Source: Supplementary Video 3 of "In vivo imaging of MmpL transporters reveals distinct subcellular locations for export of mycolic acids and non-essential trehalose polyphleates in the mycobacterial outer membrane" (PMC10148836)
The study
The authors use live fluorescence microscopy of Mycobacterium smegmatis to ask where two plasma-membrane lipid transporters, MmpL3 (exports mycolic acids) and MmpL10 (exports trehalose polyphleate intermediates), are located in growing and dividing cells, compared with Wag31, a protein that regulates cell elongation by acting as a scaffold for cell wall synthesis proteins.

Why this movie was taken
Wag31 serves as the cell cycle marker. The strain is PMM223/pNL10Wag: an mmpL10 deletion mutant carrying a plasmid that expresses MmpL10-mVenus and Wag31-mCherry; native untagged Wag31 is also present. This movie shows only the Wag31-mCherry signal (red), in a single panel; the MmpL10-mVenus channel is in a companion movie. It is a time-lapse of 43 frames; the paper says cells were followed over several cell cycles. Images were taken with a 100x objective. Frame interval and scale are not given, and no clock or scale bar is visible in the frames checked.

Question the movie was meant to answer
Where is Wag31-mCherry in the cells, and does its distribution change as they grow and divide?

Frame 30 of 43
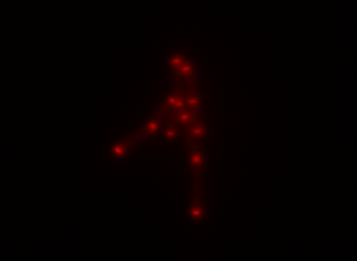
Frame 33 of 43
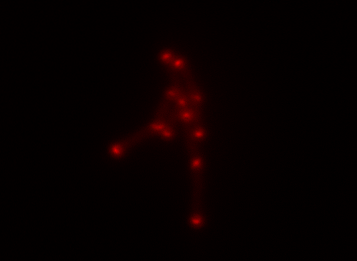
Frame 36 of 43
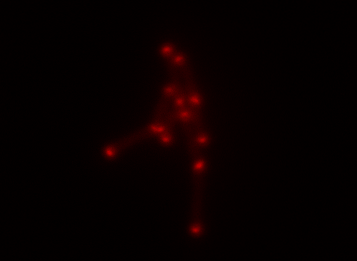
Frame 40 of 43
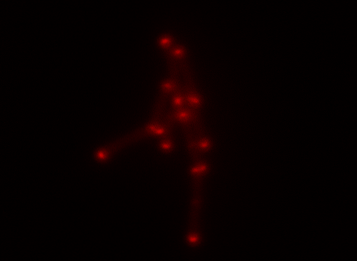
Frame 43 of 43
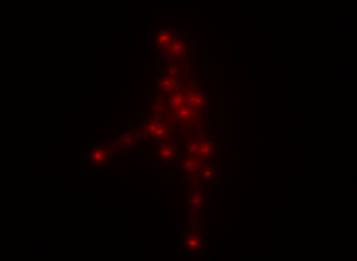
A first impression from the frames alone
Septal Wag31 widens across the cell into two side-by-side peaks that foretell the direction of the later slip. Seen: in frames 17-19, and again in frames 36-41, the compact septal focus lengthens into an oblique bar lying mostly across the cell axis. In frame 41 it has two peaks side by side. When each site parts, the two new poles lie on the sides the bar ends already occupied. In both cases the bar tilts the same way, and the junction-side daughter's pole ends on the same flank. Two tip-to-tip poles should resolve along the axis, not across it. Inference: sisters may concentrate Wag31 on opposite sides of the septum, or shear sideways for several frames before visible separation, so the one-step slip may have a slow precursor. A ring seen edge-on would also give two transverse peaks, and both cases come from one lineage.

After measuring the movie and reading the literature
Septal Wag31 bar probably shows sisters already bending
In a few dividing mycobacterial cells the Wag31 spot at the division site stretches into a sideways bar for several frames, most likely because the two new cell ends are already bent and slowly moving past each other, not because the protein was laid down on opposite sides in advance.

What cannot be tested comes first: there is no z-stack, membrane dye or wall label, so which sister owns each Wag31 peak, and what drives the movement, is inference. One test also went against tight coupling: frame-to-frame changes in body shift and bar length do not agree (r=-0.33, n=9).

Wag31 gathers at the septum of a dividing Mycobacterium smegmatis cell and ends on the two new poles. The first reader saw the septal spot stretch sideways before the sisters slipped, toward the sides the poles later took. The observation holds. At the late site the spot is compact to about frame 37, then reaches an aspect ratio of 2.76 by frame 41 while turning from -55 to -10 degrees; at frame 42 two foci lie about 18 px apart. The early site elongates in frames 17-19, though there two peaks are not proven. Pole sides match bar ends in 2 of 2 slips, both in one lineage. Two free poles stay the same size, so it is not blur.

"Foretells the slip" must be narrowed. Of four readable bars in this movie two slip and two are still bars at the last frame. In the WT movie both first septa form bars with the bend, and neither slips in one step by frame 23.

In the companion outline of the late cell the body bends 9-13 degrees by frames 29-33, before the bar grows. The upper tip shifts sideways against the lower from about -1.8 px to -0.5 by frame 35 and 2.6 by frame 41; the extrapolated midlines give 2.6-7.3 px in frames 38-41, but are noisy. Bar gap and offset rise together (r=0.80 and 0.92, n=10), which two trends could also do. The paper's Fig. 2b shows what looks like these cells, labelled V-snapping, with the foci still compact, so the authors too seem to place separation before the early bar. Without Wag31-mCherry, 1 of 2 cells examined bends, steps and overlaps; the other stays hinged while watched.

I therefore hold, at about 75%, that the bar is new poles on sisters already hinging and shifting. Prior placement on opposite flanks is not excluded (about 10%), nor is an edge-on ring, which suits the first faint signal at frames 8-9.

The paper names the stages and plots Wag31 along the cell only. The nearest paper opened shows mid-cell foci splitting into new poles; another shows abrupt snapping. What remains new is a few-cell description of a sideways bar between bend and slip: a modest detail of a known process.

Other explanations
(1) Wag31 placed on opposite flanks of an intact septum before movement, foretelling the slip. For: pole sides match bar ends in 2 of 2 slips; weak oblique elongation (ratio about 1.2) at f32-35 while the tip shift is only starting; frame-to-frame synchrony with the body is absent (r=-0.33). Against: the bend is present by f29-33, and 2 of 4 bars give no slip by f43. About 0.12.
(2) Ring or disc seen edge-on. For: peak gap 7 px is less than fitted cell width 13.7 px; first septal signal at f8-9 is transverse. Against: the late bar starts compact, lengthens and turns 45 deg, then becomes two poles. No z-stack, so not excluded. About 0.08 for the late bars; plausible for f8-9.
(3) Blur, drift, focus: two free poles do not broaden. About 0.01.
(4) Overlap with neighbouring poles: real at the early site from f20 and possible for the upper right and left lower bars; no neighbour enters the late-site fit. About 0.04.

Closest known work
Nearest opened: PMC4016276 (passages): M. smegmatis time-lapse in which mid-cell GFP-MabA foci split in two after division and become new poles, with Wag31 at the septum; same splitting, no sideways bar or direction. PMC6978421 (passages): AFM shows abrupt snapping of siblings by about 100 nm on average, hard to see optically, and Wag31-GFP build-up at new poles; same snap, no slow sideways shift. PMC2818839 (passages): E. coli daughters slide side by side on agar; same sliding, other organism. PMC3438161 (passages): septal PBP1a-mCherry spot and V-snapping background. PMC10148836: source paper, opened. PMC3989709 and PMC6644302 (passages): nothing relevant found. What is left as new: only the several-frame sideways Wag31 bar between bend and slip, in a few cells. Mechanical-fracture papers on V-snapping are recalled from memory and were not returned by the searches.

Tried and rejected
Blur/focus, saturation and repeats: rejected. Length alone does not exclude a ring: bar FWHM at f41 is about 14.9 px against a fitted width of 13.7 px. Midline offset at the early site failed because rows above the septum lock onto the neighbouring cell. Frame-difference correlation came out against tight coupling. WT slip direction not scored: poles become crowded from about f26. No physical units: no frame interval or pixel size was found.

